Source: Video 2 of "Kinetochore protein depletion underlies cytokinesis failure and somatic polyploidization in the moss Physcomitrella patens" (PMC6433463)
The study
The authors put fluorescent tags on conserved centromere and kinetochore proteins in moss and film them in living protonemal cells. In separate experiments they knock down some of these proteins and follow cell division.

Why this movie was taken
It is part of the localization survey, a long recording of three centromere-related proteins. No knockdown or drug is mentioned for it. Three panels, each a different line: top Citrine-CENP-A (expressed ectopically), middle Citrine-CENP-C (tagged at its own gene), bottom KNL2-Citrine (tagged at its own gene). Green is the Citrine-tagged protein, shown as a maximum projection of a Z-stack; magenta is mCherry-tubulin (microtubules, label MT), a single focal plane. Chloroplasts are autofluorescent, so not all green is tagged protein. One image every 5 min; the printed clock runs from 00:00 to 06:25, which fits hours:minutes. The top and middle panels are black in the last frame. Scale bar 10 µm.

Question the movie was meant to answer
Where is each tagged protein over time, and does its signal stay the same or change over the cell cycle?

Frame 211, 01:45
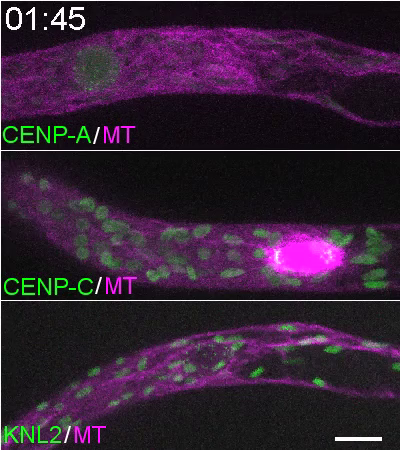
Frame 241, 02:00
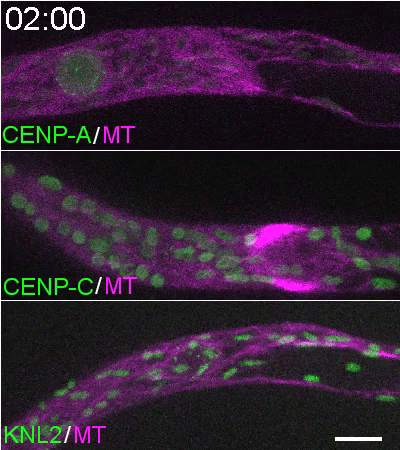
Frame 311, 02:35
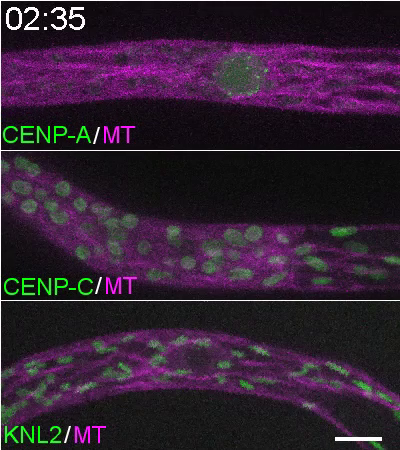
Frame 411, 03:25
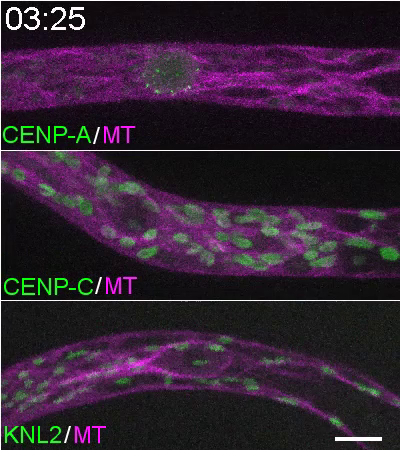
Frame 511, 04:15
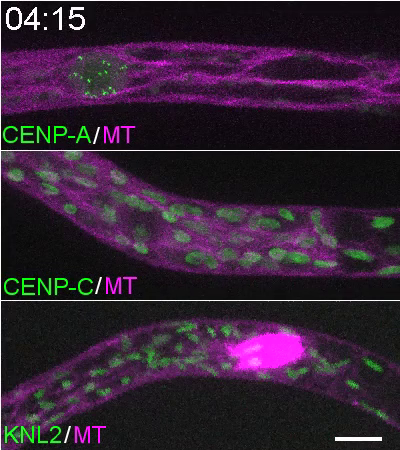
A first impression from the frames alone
KNL2 leaves centromeres about 1.5 h before envelope breakdown. Seen: clear KNL2 dots at 01:30-02:00 weaken by 02:10-02:30. None can be found from 02:35 until the spindle is present at 04:10, although the nucleus is dark and uncluttered at 02:45-04:00 and chloroplasts stay bright. The loss comes before the strong convergence of microtubules on the nucleus (about 03:05-04:00), so it is not a consequence of chromosome condensation or envelope breakdown. Inference: a timed eviction, or degradation without replacement, in late interphase, probably G2. That would end a loading window well before mitosis and leave the existing CENP-A chromatin to specify the kinetochore. The lead time is the striking part. The direction of change resembles Arabidopsis alphaKNL2, already cited in the notes.

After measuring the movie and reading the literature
Moss KNL2 dots fade well before division
In the single moss cell that could be followed, a centromere-maintenance protein faded almost to nothing about 80 to 95 minutes (firmly, at least 40 minutes) before the nucleus opened for division, and its dots were visible again about 30 minutes after that opening.

First, what is missing. The timing rests on one cell of one. More timed cells, a replication marker, a second centromere marker and inhibitor tests are needed and cannot be supplied by these files.

KNL2 helps mark centromeres so that new CENP-A can be added. In the one cell followed from interphase through division, nuclear dots were frequent from 60 to 125 min (61 in 14 time points, about eleven times the cytoplasm rate), halved in density at 130-150 min, and were almost gone afterwards. The nucleus was intact at 245 min and a spindle present at 250 min, so most of the signal was lost 80-95 min before envelope breakdown.

One measurement speaks against complete loss that early. From 155 to 200 min there were still 10 faint hits in 10 time points, slightly above the cytoplasm rate (p 0.048). Several sit on blurred chloroplast-like patches, but not all. From 205 min there was one hit in nine time points. Complete loss is therefore firm only for the last 40-45 min, and very weak dots would be missed throughout. Microtubules gather beside the nucleus from 185 min. The main fall precedes that; the faint residue may not.

Artefacts do not explain the fall well. Defocus did erase dots at 20-40 min, but later the chloroplasts stayed numerous and sharp. Bleaching is unlikely because dots were back in daughter nuclei at 275 min and plentiful at 320 min, although one intermediate time point (295 min) had only one. The panel is re-framed at 155 min, after the decline had begun.

The observation is confirmed with that narrowing; the interpretation is only partly supported. Seen: a fade, a long near-absence and a return. Untested: G2, eviction versus degradation, and any link to CENP-A loading. The tag is on one of two paralogs.

The paper already shows KNL2 in interphase and none in prophase, and its timeline ends KNL2 at the prophase border. Video 1's single KNL2 cell agrees but starts too late to time the loss. In Arabidopsis, beta-KNL2 is nearly undetectable shortly before mitosis and alpha-KNL2 is absent in prophase, with degradation proposed at mitotic onset. What is left as new is the length of the delay in moss: a modest, checkable lead.

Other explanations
1. Defocus, about 8%. For: it did erase dots at 20-40 min. Against: then few chloroplasts stayed in view; at 155-245 min there are 26-62 near the nucleus with sharpness 24-27, as before.
2. Bleaching, about 3%. For: chloroplast brightness falls about 30%. Against: dots fall much further and return by 275-320 min.
3. Strong dimming rather than complete loss, about 35%, compatible with the main reading. For: excess at 155-200 min, p 0.048, and amplitude-15 dots mostly missed. Against: only 1 hit in 9 time points after 205 min.
4. Ordinary prophase loss in a cell with a slow prophase, about 20%. For: microtubules gather for about 60 min here, and faint hits last until about 200 min. Against: most of the signal is gone by 150-155 min, 30-35 min before gathering. Chromosome condensation was not imaged.

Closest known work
Nearest, PMC6433463 (source, opened): same protein, same direction, absent from prophase; no lead time.
PMC9210943 (opened): Arabidopsis beta-KNL2 'almost not detectable shortly prior to mitosis', then back in M phase; alpha-KNL2 undetectable in prophase to early anaphase. Same kind of loss; other species, and no lead time in the passages read.
PMC12231567 (opened): Arabidopsis alpha-KNL2 degraded through APC/C-CDC20, proposed at mitotic onset; a candidate mechanism, untested in moss.
PMC12903445 and PMC13294675 (opened, keyword passages only): no pre-mitotic timing found.
Lermontova 2013 (PMC3809539): not available, known only as cited.
Left as new: the length of the delay, in one cell.

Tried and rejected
A simple top-5 dot score was contaminated by chloroplast edges and replaced by a compactness test with cytoplasm control, injected dots and outline jitter. The same detector run over the CENP-A and CENP-C panels was not restricted to nuclei; the CENP-A counts (30-55) are uninformative, and the CENP-C counts (11-25, median contrast 23-42 up to 95 min) only show the detector works on clear dots. Videos 3-9 were not opened; their descriptions list no KNL2 line.

